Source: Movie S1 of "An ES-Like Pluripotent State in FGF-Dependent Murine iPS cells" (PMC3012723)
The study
The authors reprogram mouse fibroblasts with Oct4, Sox2, Klf4 and c-Myc in medium containing bFGF instead of LIF. They call the resulting lines FGF-iPSCs and test their pluripotency, including what they can differentiate into in culture.

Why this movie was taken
It is part of the in vitro differentiation tests. FGF-iPSCs were detached with collagenase IV, grown in suspension as embryoid bodies (about 6 days in the methods), then plated at very low density on gelatin-coated dishes in DMEM with serum (20% in the methods and figure legend, 10% in the main text) for about 15 to 20 days. The movie shows living cells from such a differentiation; the exact line and day are not stated. It is a single grey-scale panel that appears to be transmitted light, with no fluorescent marker visible. No clock, frame interval or scale bar is given. The file has 299 frames, of which about 179 are distinct, so some are repeats.

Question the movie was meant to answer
Does the differentiated culture show any visible activity or movement and, if so, where in the field and with what pattern over time?

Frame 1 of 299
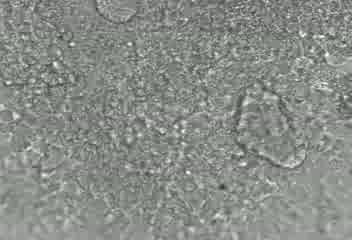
The cells here descend from fibroblasts reprogrammed to pluripotency, then released from it: aggregated as embryoid bodies, they exchange signals that start germ-layer specification, and once plated in serum they spread and mature as mixed tissue. In other mouse pluripotent lines, such outgrowths often contain cardiomyocytes. These cells depolarise spontaneously, let in calcium that triggers further release from the sarcoplasmic reticulum, and shorten their sarcomeres; gap junctions pass the depolarisation on, so a connected patch twitches together and tugs on its passive neighbours. The movie tests whether any cells here have acquired a working function of this kind. Regular, local, repeated shortening would point to cardiac cells; slow or irregular contraction would fit smooth or skeletal muscle better, and crawling would show only motility.

At this moment the culture is a dense, apparently multilayered growth, with granular, refractile texture across most of the field and few separable cell borders. Within it lies a sharply bounded, rounded-triangular structure, with part of a second, rounder one at the field's edge; these are probably fluid-filled cysts or cavities, though compact cell clumps are possible. Their crisp edges should reveal any pull from surrounding tissue. Without a marker, cell identity is open, and one still frame cannot show whether anything contracts.

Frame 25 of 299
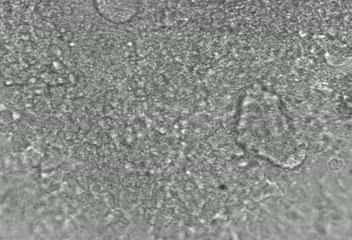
The tissue gives one faint, brief inward tug early in this interval and then lies at rest. Granules in the upper and central part of the growth soften along their direction of travel, and just afterwards the wall and far lobe of the rounded-triangular structure sit very slightly toward the middle of the growth, by about a tenth of a granule's width. Tissue above and below leans toward the same region, while texture beyond the structure stays sharp, so this is local movement and not stage drift or loss of focus. All of it then returns to its starting place. The finer texture after the opening frame is a compression effect, not cell remodelling.

So small a pull, seen as a smear followed by a slight leftover displacement, could be a weak twitch, or a full one whose peak fell between two recorded pictures. Probably some cells here already shorten on a calcium rise and relax as calcium falls, but one faint event cannot show that. The absence of any lasting displacement means that crawling or spreading is not detectable, as expected if the recording covers only seconds.

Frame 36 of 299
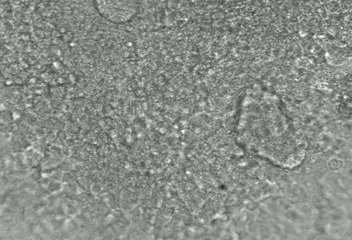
A patch of this tissue contracts and relaxes within the interval, the first clear sign that the culture contains working contractile cells. Granules in the centre of the growth shift and pass through focus together, while the near wall of the rounded-triangular structure is drawn toward them. Bright cells on the opposite side also move inward, so the pull converges on the central region and probably drags passive neighbours. By the current frame, granules and wall are almost back in their earlier positions.

This full recovery argues against crawling. The displacement is several times larger than the faint early tug but has the same convergent layout, so the tug was probably an earlier twitch of the same cells, caught off its peak. Probably, a calcium rise drives actomyosin shortening across coupled cells, then calcium removal lets the stretched tissue recoil. The shortened state here is a single recorded picture repeated over six file frames, so its duration cannot be read. A cardiac patch is the leading guess, but without a time scale or marker smooth or skeletal muscle remains possible.

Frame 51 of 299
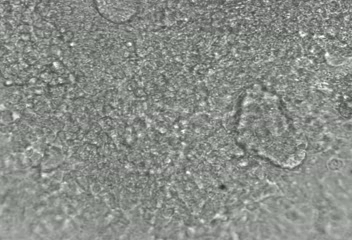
The contractile patch stays relaxed through this interval, with no second twitch visible. The central granules keep their spacing, and the near wall of the rounded-triangular structure holds its place, so the tissue had essentially finished recoiling by the previous frame and now sits at a stable resting length. Slight sharpening of the texture is no larger than compression flicker and does not indicate shortening.

A brief contraction flanked by longer quiet stretches suggests discrete, triggered twitches rather than sustained tone, which makes slow tonic smooth-muscle contraction less likely. If these are cardiomyocytes, their cytosolic calcium is probably low now, pumped back into the sarcoplasmic reticulum and out of the cell, while pacemaker cells drift toward the next threshold. Spontaneous twitching of skeletal myotubes could look similar. Rhythm remains untested until another contraction appears, and repeated frames make the length of this pause uncertain.

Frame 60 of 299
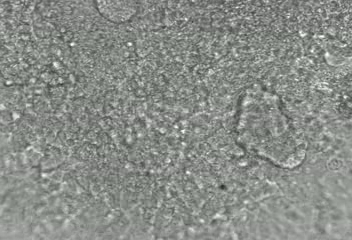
The same patch makes a second full-sized contraction and lets go, so the twitch is a recurring event. Central granules change position and focus together, bright cells on the opposite side of the patch move inward, and the far wall of the rounded-triangular structure shifts toward the patch, narrowing its outline. Cells on opposite sides move in opposite directions, toward each other, which rules out stage drift. A dark speck below the patch hardly moves although the tissue around it does, so it is probably debris outside the tissue.

Repeating the earlier convergent pull suggests that the same electrically coupled cells fire again, with the structure's wall stretched passively. Underneath, a pacemaker probably reached threshold, calcium release activated the myofilaments, and reuptake then let elastic neighbours recoil. The shortened state is again one recorded picture held for six file frames, so it shows the degree of shortening but not how long it lasts. Two similar twitches separated by rest strengthen the cardiomyocyte reading, though they give only one firm interval, so regularity is unproven and spontaneously active skeletal myotubes are not excluded.

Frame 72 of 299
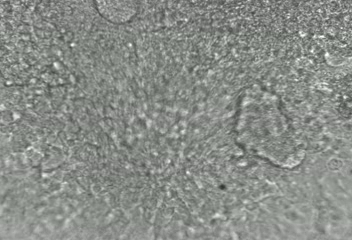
The patch fires a third time, and this frame catches the tissue mid-stroke. It stays at resting length for most of the interval, then abruptly its granules smear into streaks that radiate from the lower centre of the patch. The near wall of the rounded-triangular structure is drawn slightly toward that point. The streaks are motion blur, perhaps with frame blending, so they show the axis of movement but not its sign. The preceding rest and the wall's shift indicate shortening. The dark speck and the cells far to either side stay sharp, which rules out stage movement.

The streaks map a single strain field: a broad region moves together around a nearly still centre, as expected if coupled cells contract almost synchronously. A rapid spread of depolarisation through gap junctions is the probable cause. Such wide, convergent motion fits a cardiomyocyte sheet better than isolated myotubes twitching along their own axes, though the still centre need not be the pacemaker. Three twitches separated by rests suggest rhythm, but repeated frames blur the exact intervals.

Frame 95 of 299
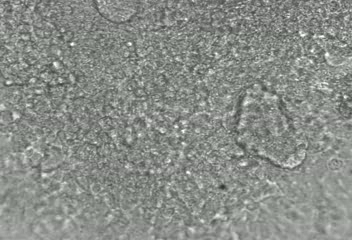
The patch completes its third twitch and then rests. The streaked granules regain a sharp, evenly spaced texture in one step, but a small inward displacement of the upper cells, wall and far lobe, under half of that seen with the streaks, persists for one more recorded picture before it too disappears. The bounded structure's far lobe thus settles away from the patch in two small steps, as expected when a passively stretched wall is released. After that, the granules and wall hold their places to the end of the interval. A block-like softening late on is compression, not a beat.

The streaks could include recoil as well as shortening, since the tissue returns to rest so soon after them. Either way, full return to the same positions implies elastic tissue with little residual tension. The brief remainder probably marks the end of relaxation. In cardiomyocytes this would reflect calcium reuptake by the sarcoplasmic reticulum and cross-bridge detachment, followed by recoil of the stretched matrix.

The pause already outlasts the gap between the second and third twitches in file frames. That gap was only three recorded pictures long, however, so one picture more or less says little about whether the firing is even.

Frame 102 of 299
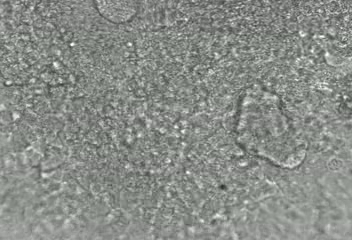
The patch fires a fourth time, ending its rest and showing that the pause was not an arrest. Shortening is nearly complete within one frame step: the bounded structure's near wall moves toward the patch, bright cells on the opposite side shift inward, and cells above are drawn down toward the same central region. Granules there swap sharp points for broader blobs, probably because shortening cells thicken at constant volume and carry granules through focus. The dark speck below again hardly moves. By the current frame, wall and granules are almost back at rest.

The abrupt onset over so wide an area again suggests fast electrical spread followed by calcium-driven shortening, which suits coupled cardiomyocytes. The shortened state is one recorded picture repeated, so the length of the calcium-activated phase cannot be read. Shortening reaches almost the same extent as in the second twitch, and recurrence in the same place is now well supported. The gaps between clear twitches so far are 24, 18 and 24 file frames, that is four, three and four recorded pictures, so they differ by no more than one picture and are compatible with an even rhythm.

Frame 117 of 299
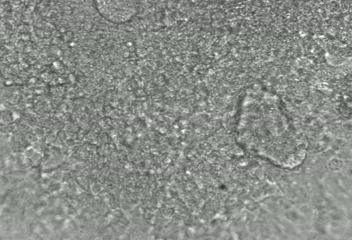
The contractile patch stays relaxed after its fourth twitch, and no fifth appears in this interval. Central granules keep their spacing and focus, the bounded structure's near wall holds its position, and the bright cells on the opposite side do not move inward. A brief block-like loss of texture midway is compression, since every granule reappears in place.

The lack of further drift shows that recoil was essentially complete by the previous frame, so the tissue lets go quickly and fully instead of relaxing slowly or holding tone. If these are cardiomyocytes, their calcium is probably low and most cross-bridges detached, while pacemaker cells depolarise slowly toward threshold, an electrical change this contrast cannot show. A quiet stretch of this length falls within the range of earlier pauses, so it fits an even rhythm without testing it.

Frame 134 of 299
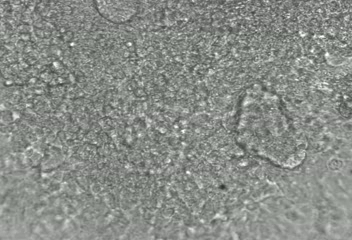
The patch fires a fifth time soon after the previous frame, then relaxes and rests. Granules in the upper and left parts of the patch swell into broad bright blobs or smear along lines pointing toward its lower centre, while a small cluster of bright granules nearer that centre and the dark speck below stay almost in place. The bounded structure's near wall and the cells above move only about a quarter as far as in the full twitches, yet in the same inward directions.

The recurring pattern, converging on a nearly fixed centre, suggests that the same coupled cells are recruited each time, probably by an action potential spreading through gap junctions and triggering calcium release. The small displacement need not mean a weaker beat: the tissue was at rest in the preceding picture, so this one probably caught it early or late in its stroke. If so, shortening and relaxation take little longer than the time between recorded pictures. The granules then regain their resting positions, and the faint leftover blob on the patch's left side is a compression remnant, since nothing there remains displaced.

The wait before this twitch equals the longer of the earlier gaps. Repeated firing at one site strengthens the case for a cardiac pacemaker, though strict regularity remains unproven.

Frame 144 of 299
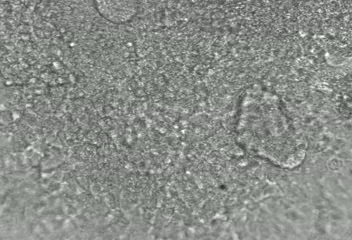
The patch fires a sixth time and returns to rest within this short interval. At its peak, the near wall of the bounded structure is drawn toward the patch, and the two bright cells above are pulled down toward it and then return. Cells on opposite sides move toward each other, so this is again local traction, passed through adhesions to passive neighbours. Sharp granules in the patch give way to broad blobs, including the bright central cluster that stayed almost put in the previous beat. That cluster is now carried downward and probably leaves focus as shortening cells thicken, so the nearly fixed point must be smaller or lower than I implied.

The same granules then reappear almost exactly where they began, so these cells relax fully with little lasting deformation. In cardiomyocytes, rapid calcium reuptake and elastic recoil would do this. The beat came three recorded pictures after the last, which shows that the cells had already regained excitability. Every gap between clear beats so far is three or four pictures long, so the firing is regular to within the sampling, though finer variation would be invisible.

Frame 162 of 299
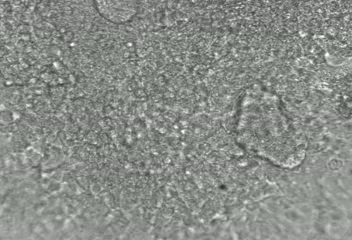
The patch fires a seventh time and relaxes, again recruiting the whole contractile area at once. After a rest in which nothing shifts, granules across the patch abruptly smear into streaks aimed at its lower centre, then regain their sharp resting positions. The two bright cells above dip slightly toward the patch during the streaking, so it includes inward pull, probably blended with recoil.

The lone bright granule beside the dark speck dims but barely moves, while the central cluster blurs. This places the mechanical balance point near that granule, lower than I first suggested. Coupled cells probably shorten together around it as calcium activates their myofilaments, so displacement cancels there; it need not be where excitation starts.

The streak pattern closely matches the third twitch, favouring a stable, electrically connected population over separate myotubes firing by chance. The smear's persistence may be repeated frames and cannot give contraction time. The pause resembles earlier ones, making recurrence firmer than exact rhythm.

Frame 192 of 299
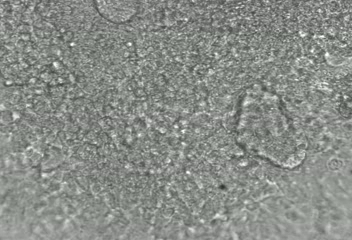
The patch fires again midway through this interval, but the pictures catch only the edges of the beat. Granules at the centre of the patch first soften while tissue beyond the structure stays sharp. In the next picture the two bright cells above sit slightly low, cells on the opposite side sit slightly inward, and the near wall and far lobe of the rounded-triangular structure are drawn a little toward the patch, while granules on the patch's left side look swollen. Everything then returns to its resting place and stays there.

The movement is about a fifth of a full beat, but it converges on the same lower centre from all sides, which compression would not produce. The faint tug before frame 25 had the same two-step form: central softening, then a small displacement. The likeliest reading is that the same coupled cells made a normal twitch whose peak fell between two recorded pictures, although a weaker contraction is possible. A full stroke would then fit within about two pictures, so calcium release and reuptake occupy only part of each cycle.

The beat follows the last by about four pictures, within the earlier range, so the pacemaker did not pause here. The tissue still returns to the same layout, with no visible lasting deformation.

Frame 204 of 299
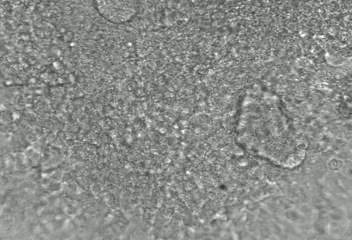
The patch fires an eighth clearly visible time and relaxes, three recorded pictures after the weakly caught beat before frame 192. Granules again smear towards its lower centre or swell into out-of-focus blobs. The bounded structure's near wall and far lobe are drawn toward the patch while the two bright cells above dip, each by roughly two thirds of the travel in the strongest beats. Streaks and displacement appear in the same recorded picture, held for six file frames, so it probably caught the tissue still moving while already well shortened; it cannot say whether it was still pulling in or starting to recoil.

The dark speck and the granule beside it move little, so the balance point is unchanged. Probably the same gap-junction-coupled cells take up calcium-driven tension together. The tissue then regains its resting layout within one sampled step, as expected if falling calcium frees cross-bridges and stretched neighbours recoil, though the held pictures hide the true speed.

With the weak beat counted, the spacing here is ordinary. A fairly regular cardiac pacemaker is now more plausible than uneven firing.

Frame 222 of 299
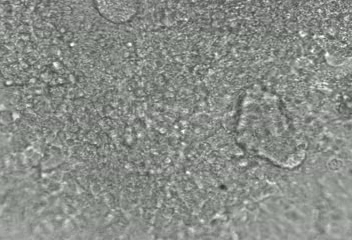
The patch fires a ninth clearly visible time and relaxes, three recorded pictures after the eighth. It rests first, then granules abruptly smear toward its lower centre, the two bright cells above dip, bright cells on the opposite side shift slightly inward and the bounded structure's near wall is drawn in. All regain their resting positions by the current frame.

Probably one wave of depolarisation again crossed the coupled cells and triggered calcium-driven shortening, and calcium reuptake then freed the elastic tissue. This gap equals the one before it, as an evenly firing pacemaker would give. The shortened state is one held picture, so its duration stays unknown.

The granule beside the dark speck fades completely at peak, probably by leaving focus, but the surrounding texture moves little and still balances just beside it, toward the patch's centre. The speck's stillness may mean debris outside the tissue. The better evidence against stage movement is that tissue above, below and to both sides moves toward one line at the same moment, with the pull weakening outward but still detectable near much of the field's edge.

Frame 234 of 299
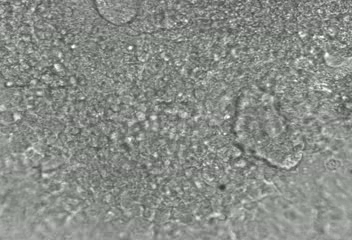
The patch fires a tenth clearly visible time, and this frame catches it in the shortened state. It rests unchanged for nearly all of the interval, then is abruptly shortened in the current frame. The two bright cells above and the edge of the rounder structure beyond them move down toward the patch, cells on the opposite side shift slightly inward, and the near wall, far wall and far lobe of the rounded-triangular structure are all drawn over. Even the small ring-shaped cell beyond that lobe shifts toward the patch, by about half the travel of the lobe, so passive tissue carries the tension well past the contracting cells.

Within the patch, the resting granules give way to broad blobs and different sharp points instead of streaks, and the displacement is as large as in any earlier beat, so the tissue is probably near peak shortening, where motion slows and thickened cells lie at a new focus. Cytosolic calcium is presumably high and cross-bridges are engaged across the coupled cells. Another beat after a third equal gap supports sustained cardiac-type pacing, though not its exact rate.

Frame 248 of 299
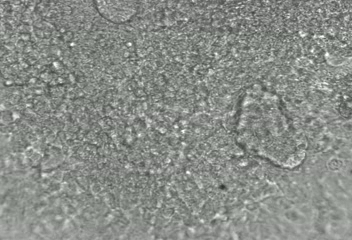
The patch lets go of its tenth contraction and settles back to rest. The shortened state looks unchanged at first, perhaps through repeated frames, and then the tissue releases within one sampled step. The two bright cells above and the edge of the rounder structure beyond them move back up, and the rounded-triangular structure's far lobe swings away from the patch, restoring its tapered outline. The ring-shaped cell beyond it also moves back outward, which confirms that its earlier shift was passive traction.

The patch's resting granules, including the bright one beside the dark speck, reappear together. That fits near-simultaneous relaxation of coupled cells, probably as calcium returns to the sarcoplasmic reticulum, cross-bridges detach, and stretched matrix and neighbours pull the tissue back. No slow tail follows, so little tension seems to remain. If playback is near real time, so abrupt a release argues against smooth muscle, though it cannot exclude skeletal myotubes. No eleventh beat appears before the current frame.

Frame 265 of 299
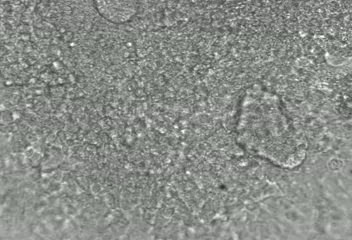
The patch fires an eleventh clearly visible time soon after the previous frame and is back at rest well before the current one. At peak, the two bright cells above are pulled down, cells on the opposite side shift slightly inward, and the far lobe of the rounded-triangular structure and the ring-shaped cell beyond it are drawn toward the patch. Granules become broad blobs in nearly the same pattern as in the tenth beat, with about nine tenths of its displacement, which suggests that the same coupled cells reach a similar degree of shortening each time.

Release again comes in one sampled step, followed by stillness, as expected if calcium reuptake detaches cross-bridges throughout the patch. The two bright cells recoil with the rest of the tissue, so no delayed region is visible.

The last two beats start eighteen file frames apart, the same as the three gaps before them once the weakly caught beat before frame 192 is counted. The sequence fits a regular pacemaker, most likely cardiac, although a beat can be placed only to the nearest recorded picture, six file frames.

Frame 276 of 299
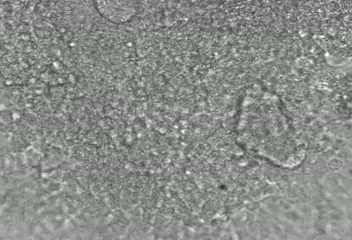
The patch fires a twelfth clearly visible time and has relaxed by the current frame. The two bright cells above are drawn down toward it, while the far lobe of the rounded-triangular structure and the ring-shaped cell beyond it shift inward. Granules give way to broad blobs in almost the same arrangement as in the last two beats, but they are more smeared above the patch, and the near wall and upper cells reach only about three quarters of the tenth beat's displacement. Probably the same coupled cells are excited together each time, and this picture caught them slightly off peak; a somewhat smaller contraction is also possible.

Release is again abrupt: granules, bright cells, lobe and ring-shaped cell are all back at rest in one sampled step, as expected if calcium reuptake frees cross-bridges almost together.

This beat starts eighteen file frames after the eleventh, the fifth equal gap in a row. That strengthens the case for a regular, cardiac-type pacemaker, although held pictures still hide its true rate, small timing differences and the duration of shortening.

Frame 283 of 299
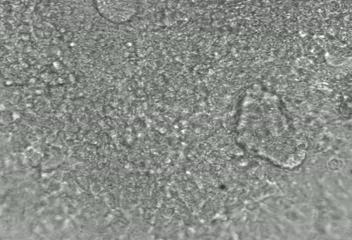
The contractile patch stays at rest after its twelfth beat, and no thirteenth begins by the current frame. Its bright granules keep their positions, the two bright cells above do not dip, and the walls and far lobe of the rounded-triangular structure hold still. The slight sharpening of the ring-shaped cell beyond the lobe is compression, since the cell does not move.

Only two recorded pictures span this short rest, but neither shows the smear or small leftover displacement that betrayed the weakly caught beats, so a missed contraction is unlikely. The absence of slow creep also shows that the tissue had finished recoiling by the previous frame and holds no visibly changing tension. If these are cardiomyocytes, calcium is probably low and pacemaker cells are depolarising toward threshold, which this contrast cannot show.

The pause is still shorter than the eighteen-frame cycle of the last beats, so it fits regular pacing without testing it. Another beat within the next ten or so file frames would.

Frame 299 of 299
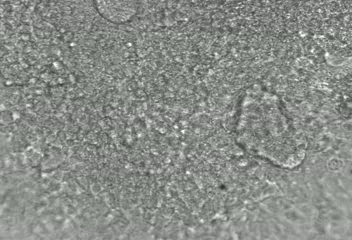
The patch fires a thirteenth clearly visible time and relaxes, meeting the earlier prediction and adding another gap of eighteen file frames. At peak, its sharp granules give way to broad blobs, the two bright cells above dip, and the rounded-triangular structure's near wall and far lobe are drawn in, almost exactly as far as in the tenth beat. The shortened state is again one held picture. The granules then return almost together, and the patch ends the movie at its original resting layout.

The last seven beats, counting the weakly caught one before frame 192, are evenly spaced, which fits a regular pacemaker driving one coupled population, probably through gap-junction conduction, calcium-triggered shortening and calcium reuptake. Earlier beats came three or four recorded pictures apart, about 21 file frames on average, so the rhythm probably quickened slightly. Together, the movie shows local, recurrent, fully reversible contraction that pulls on passive neighbours, so differentiation has produced working contractile tissue. Cardiomyocytes are the best explanation, but without a sarcomere marker, calcium or voltage recording, or time scale, neither their identity nor their beating rate is proven. With only about three pictures per cycle, a faster rhythm sampled stroboscopically is also possible.

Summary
The differentiated culture contains a patch of cells that contracts as a unit, lets go completely and rests. It shows thirteen clear twitches: the first between frames 25 and 36, the third caught moving at frame 72, the tenth near peak shortening at frame 234, and the last between frames 283 and 299. Two more are caught only weakly, before frame 25 and before frame 192, probably because their peaks fell between recorded pictures. Each time the tissue converges on the patch's lower centre, dragging the two bright cells above and the wall of the rounded-triangular structure, which then recoil. The resting layouts at frames 144 and 299 nearly match, so beating leaves no visible lasting deformation.

In coupled cardiomyocytes, a pacemaker cell reaches threshold, gap junctions spread depolarisation, calcium activates the myofilaments, and calcium reuptake permits recoil. That mechanism is probable here, but only its mechanical result is visible. The last seven beats, including the weak one, are eighteen file frames apart; earlier ones average about 21.

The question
The movie clearly answers whether and where the culture moves: a central patch beside the rounded-triangular structure contracts repeatedly, and its pull weakens outward, to about a third of the maximum at one edge of the field and a tenth at the far corner. Frame 72 shows the converging motion. Frame 234, compared with rest at 144 and 299, shows the inward pull on neighbours. Full return argues against crawling, and movement from all sides toward one place argues against stage drift.

The pattern over time is answered in file frames but not in seconds. Each recorded picture is held for six file frames, so beats come every three or four pictures, regular to within that sampling. Rate, duration and fine variation cannot be measured, and with about three pictures per cycle a faster, strobed rhythm is not excluded. Cardiomyocytes are the best explanation; the movie alone does not prove that identity or exclude skeletal myotubes.

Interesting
1. The patch's pull reaches passive tissue well beyond it, including the ring-shaped cell past the far lobe at frame 234. Cyclic stretch might influence these neighbours' differentiation. The traction is well supported; any effect is speculation. Traction-force imaging, then blebbistatin with marker staining, would test it.

2. The rhythm seems to quicken by about a seventh, from roughly 21 file frames per beat before frame 192 to eighteen afterwards. Warming, handling or a drifting pacemaker could do this, and so could uneven recording; confidence is moderate that the spacing changed and low on the cause. Time-stamped calcium or voltage imaging would test it. Ivabradine, which slowed other mouse stem-cell-derived cardiomyocytes engineered to overexpress a pacemaker channel (PMC4575154), would probe the pacemaker current.

3. The contracting patch borders bounded structures that may be fluid-filled cysts. In other mouse embryoid bodies, medium from extraembryonic endoderm cells raises the share that form beating areas (PMC2958120), so the closeness could reflect signalling or chance. Confidence is low, since even their identity is unproven. Staining for troponin T and endoderm markers across many outgrowths, then co-culture or ablation, would test it.

